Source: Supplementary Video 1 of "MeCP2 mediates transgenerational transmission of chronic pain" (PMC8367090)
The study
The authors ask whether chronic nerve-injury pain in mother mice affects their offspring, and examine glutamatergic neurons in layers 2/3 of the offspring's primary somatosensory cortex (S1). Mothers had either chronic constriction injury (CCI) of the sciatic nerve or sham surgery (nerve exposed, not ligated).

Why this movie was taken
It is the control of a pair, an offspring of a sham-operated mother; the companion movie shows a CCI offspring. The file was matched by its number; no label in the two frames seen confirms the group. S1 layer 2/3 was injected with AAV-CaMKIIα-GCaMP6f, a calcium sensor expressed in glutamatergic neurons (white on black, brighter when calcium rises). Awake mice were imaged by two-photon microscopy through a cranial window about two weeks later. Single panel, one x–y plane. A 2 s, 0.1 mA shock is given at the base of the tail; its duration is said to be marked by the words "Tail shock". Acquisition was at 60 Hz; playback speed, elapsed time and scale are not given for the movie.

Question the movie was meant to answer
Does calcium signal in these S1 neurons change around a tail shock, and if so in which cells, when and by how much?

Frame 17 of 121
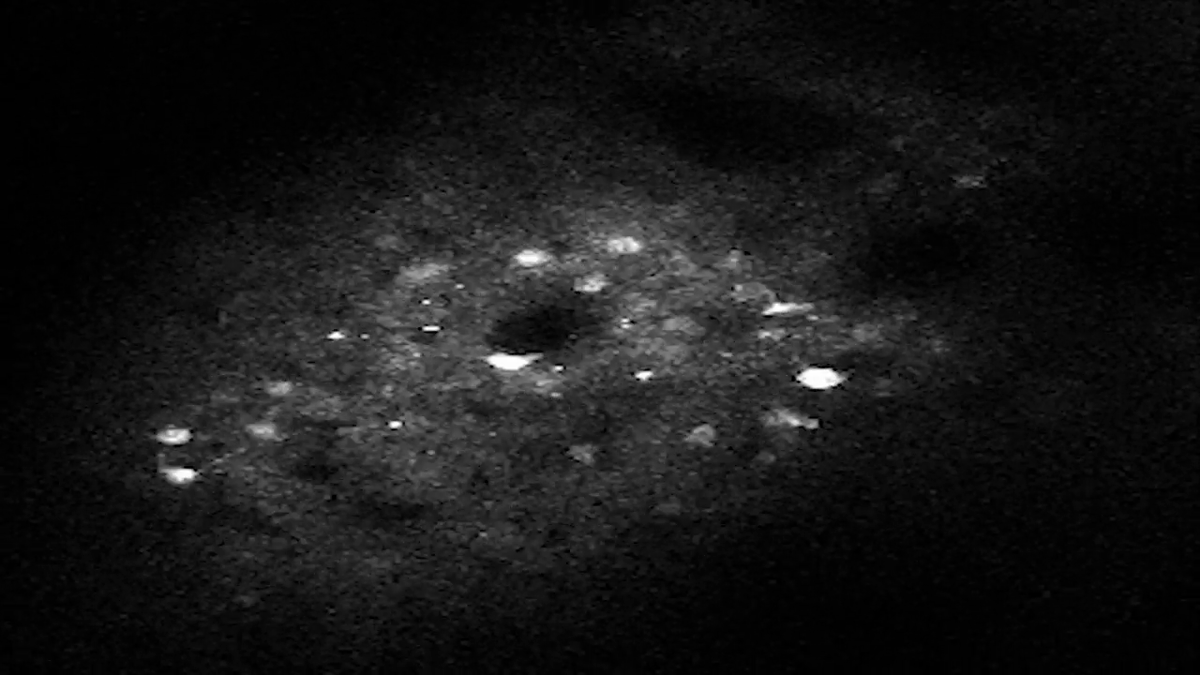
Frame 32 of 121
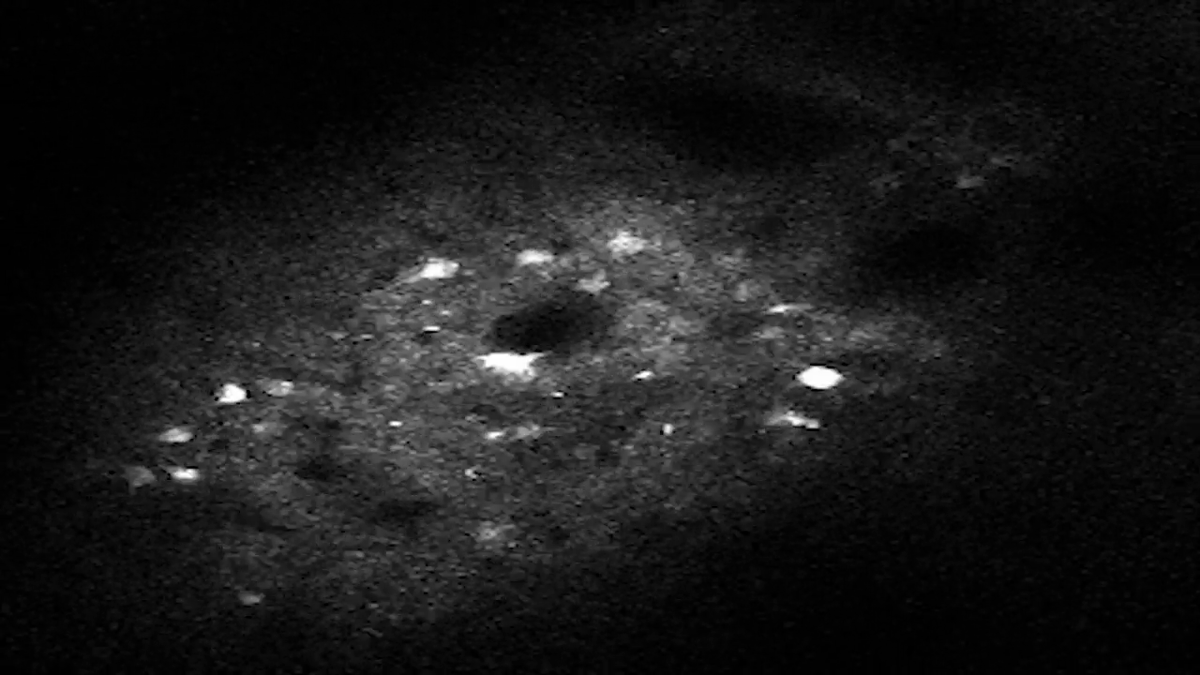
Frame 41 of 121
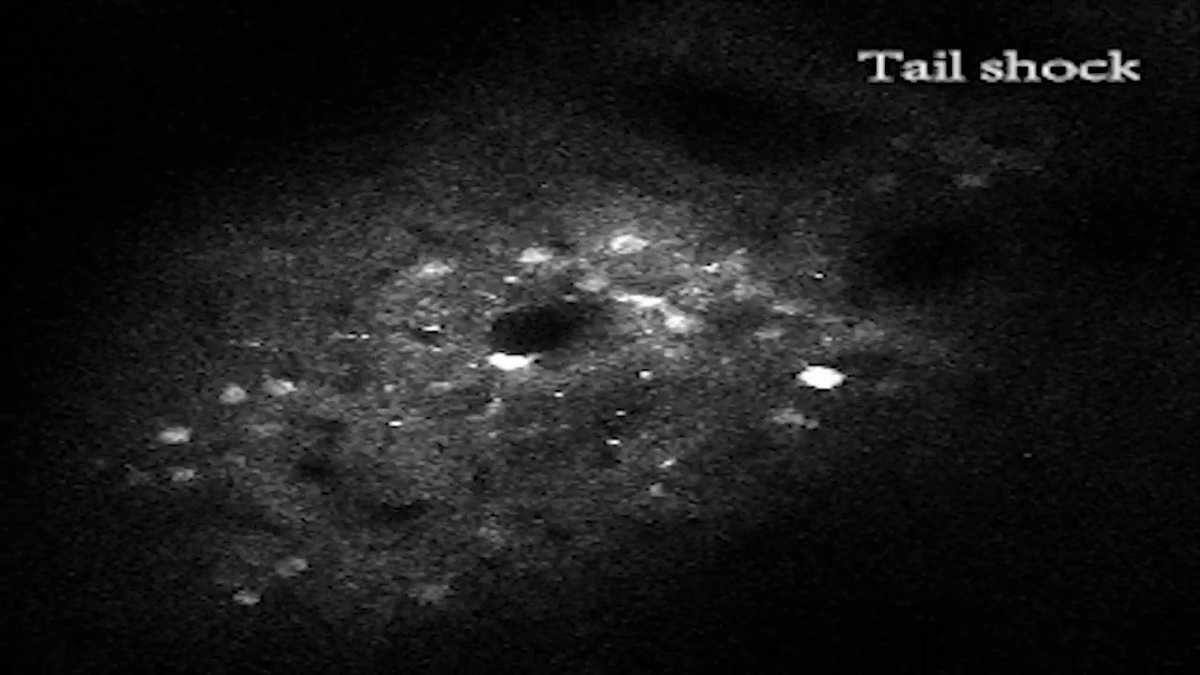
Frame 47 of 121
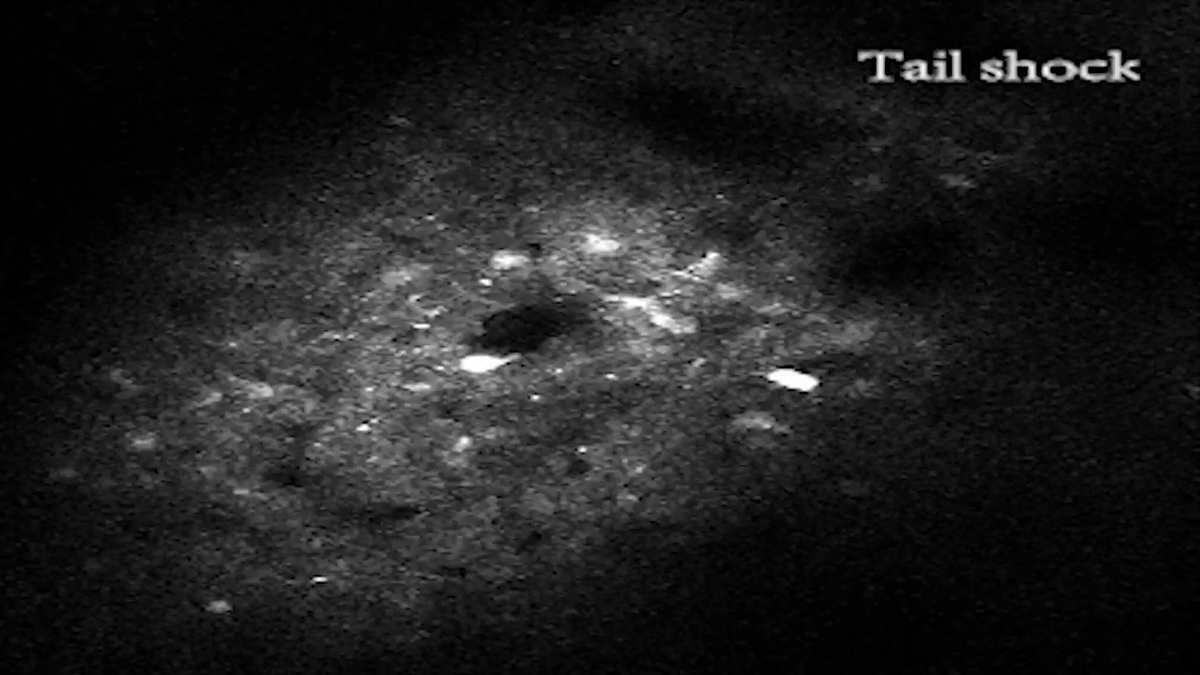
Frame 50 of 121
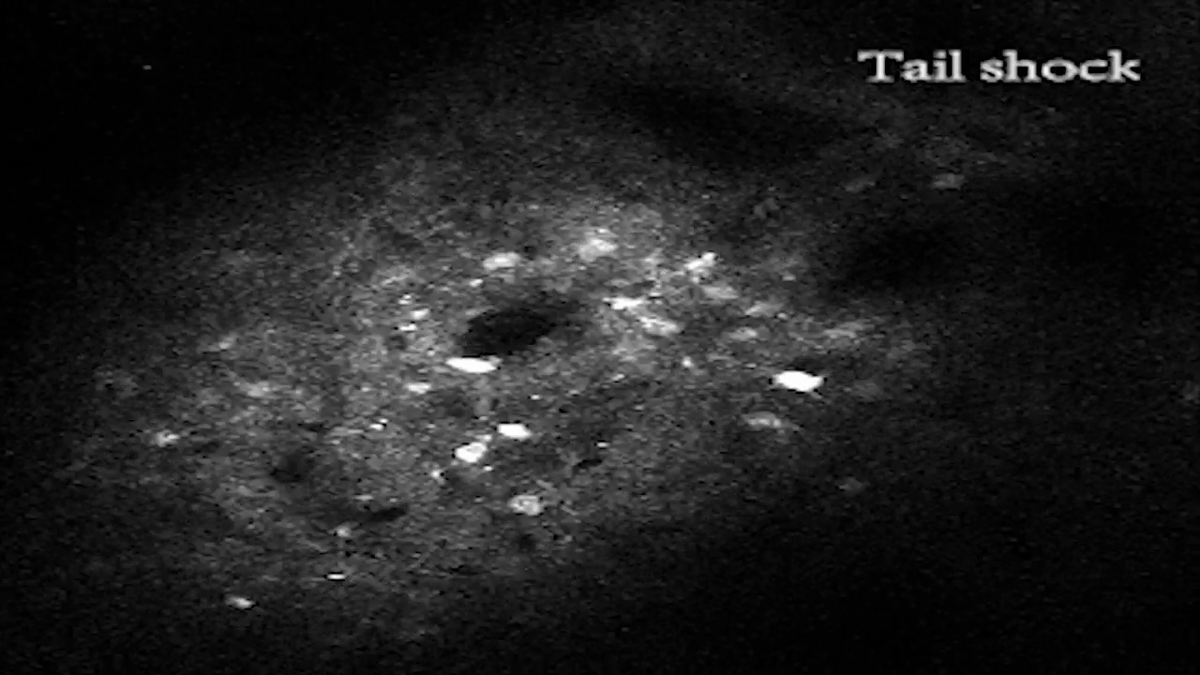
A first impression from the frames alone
After the shock, bright episodes last much longer than before it, although onsets stay staggered. Seen: before the shock, newly lit somata usually begin fading within a few new images (second outer cell from frame 17, cell below the vessel at 24, outer and upper somata at 31-32). After it, cells turn on one at a time (56, 65, 68-71, 74, 80), but several stay near white for most of the remaining movie, and about seven somata are near white at once around frame 80 against about four in frame 1. Inference: the shock or the state it induces may change event duration and overlap rather than trigger a synchronous burst. Arousal-driven depolarisation or recurrent excitation could sustain firing. The shock cuts pre-shock episodes short and saturation lengthens apparent ones, so this needs raw data.

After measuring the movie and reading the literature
Some brain cells stay lit after a shock
In one recording from a control mouse, none of 10 brightenings that began before a tail shock lasted five images, against 15 of 21 that began around or soon after it, but cells already bright when the movie opened also stayed bright for long, so the shock is not shown to be the cause.

Neurons in the upper layers of touch cortex usually light up briefly. The first reader saw that after a tail shock they seemed to stay lit. The count supports part of this, but two tests limit it, and no shock-free or repeat trial exists to test cause.

The tests against come first. Regions already bright when the movie opens also last: 7 of 10 stay above half height for five images or more, against 5 of 8 at image 20, after the shock. And when pre-shock events are measured at a low level, as a clipped display would do for larger events, 6 of 10 reach five images. Among unclipped regions the contrast falls to 0 of 5 against 1 of 13 at the stricter level.

What remains is this. The file holds 40 distinct images. Of events whose start is seen, 0 of 10 before the shock response lasted five images, against 15 of 21 starting at images 16-24. Counted as cells it is 0 of 8 against 15 of 20; leaving out the moment when the brain jumps sideways, 9 of 13. Seven of 21 post-shock events lasted at least 12 images and none of 10 before, but four of the seven are dim steps starting during the jump. Three plateaus are clear: the outer neuron, the cell above the vessel and the one between. Onsets are only partly staggered, since 10 of 28 responding regions rise at images 16-17.

Fading is not generally slower afterwards, and two cells below the vessel light again after dimming. Continued or repeated firing is therefore the likely cause of the longest plateaus, but spikes were not measured. Noxious drive, running and arousal are untested. The sideways shift decays over about ten images, and running alone sustains activity in this layer for seconds (PMC6565743).

The companion CCI movie also shows prolonged activity, 1 of 1, with a more synchronous start, but has too few earlier events to compare.

The source's Figure 2F already plots control cells raised for many seconds, peaking at different times; 2D shows bright cells at baseline. The text reports average amplitude only. The new part is one within-field count. The shock label also lasts seven images here against three in the companion for the same stated 2 s.

I judge it an ordinary strong or state-driven response; a general change in event duration is not shown.

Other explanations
Rivals overlap, so likelihoods do not add to 1.
1. Running or struggling after the shock (~40%). For: the sideways shift peaks at 21 px at image 17 and decays until about image 27; running raises L2/3 activity for seconds (PMC6565743). Against: no behaviour in the movie; authors say locomotor-linked transients were excluded.
2. Display clipping of larger events as the main cause of the >=5 contrast (~35%). For: pre events at 20% height reach 6 of 10; unclipped contrast fades at 70% height. Against: three plateaus of ~18 images; pre maximum 9 even at 20% height.
3. Chance bout in non-stationary spontaneous activity (~25%). For: persistence at image 1 matches image 20; a cohort lights at images 34-37, not locked to the shock. Against: 0 of 10 pre events long, first long onset at image 16.
4. A true change of event duration by brain state, beyond stronger drive (~8%). For: cells recruited late (22-27) also plateau. Against: snapshot and clip-copying tests.
5. Focus or registration shift (~10% as main cause; likely for some dim steps). For: four of seven very long events start as dim steps in the jump. Against: the contrast stays without onsets at 16-17 (9 of 13); field correlation stays 0.90-0.95.

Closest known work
Nearest: PMC8367090 (source, opened): Fig. 2F plots long, staggered post-shock transients. Left as new: only the within-field count, 0 of 10 pre against 15 of 21 post events lasting >=5 images.
PMC6565743 (opened): L2/3 barrel cortex activity sustained for seconds after running onset and during wall touch; same layer and time scale, no shock.
PMC6370338 (opened): POm thalamus gives L2/3 depolarisation up to ~1 s in rat S1; possible mechanism, shorter, subthreshold.
PMC5919951 (opened): noxious stimuli raise 10-s integrated calcium in ACC layer 5; other area, no event duration in passages read.
PMC6460949 (opened): pinch recruits more S1 L2/3 neurons with stronger responses; no duration comparison in passages read.
PMC10580357 (opened): S1 L2/3 GCaMP6f with hindlimb force and tail heat; frequency and amplitude, no event duration in passages read.
PMC8060029 (opened): GCaMP6f calibration for 1-5 spikes; larger bursts excluded, so it does not calibrate these plateaus.
PMC5883328 (abstract only): arousal effects on sensory cortex depend on modality.

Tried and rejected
Repeated frames: removed, 40 distinct images. Drift: registered; onsets at the jump omitted, 9 of 13 remain. Duplicate ROIs: merging left 70 groups, 0 of 8 against 15 of 20 cells. Threshold choice: ten settings, same direction. Slower decay: not generally seen. Unclipped-only test: not decisive. Snapshot and clip-copying tests: came out against a general lengthening. Clipping as whole cause: rejected only for three ~18-image plateaus. CCI duration control: not possible. Correction to the first version: of 8 ROIs active in both periods, 7 had a longer event after and 1 equal; ROIs >150 in images 4-16 are 2-5. Searches (open PMC titles and abstracts) found no paper comparing pre- and post-shock event duration in S1.

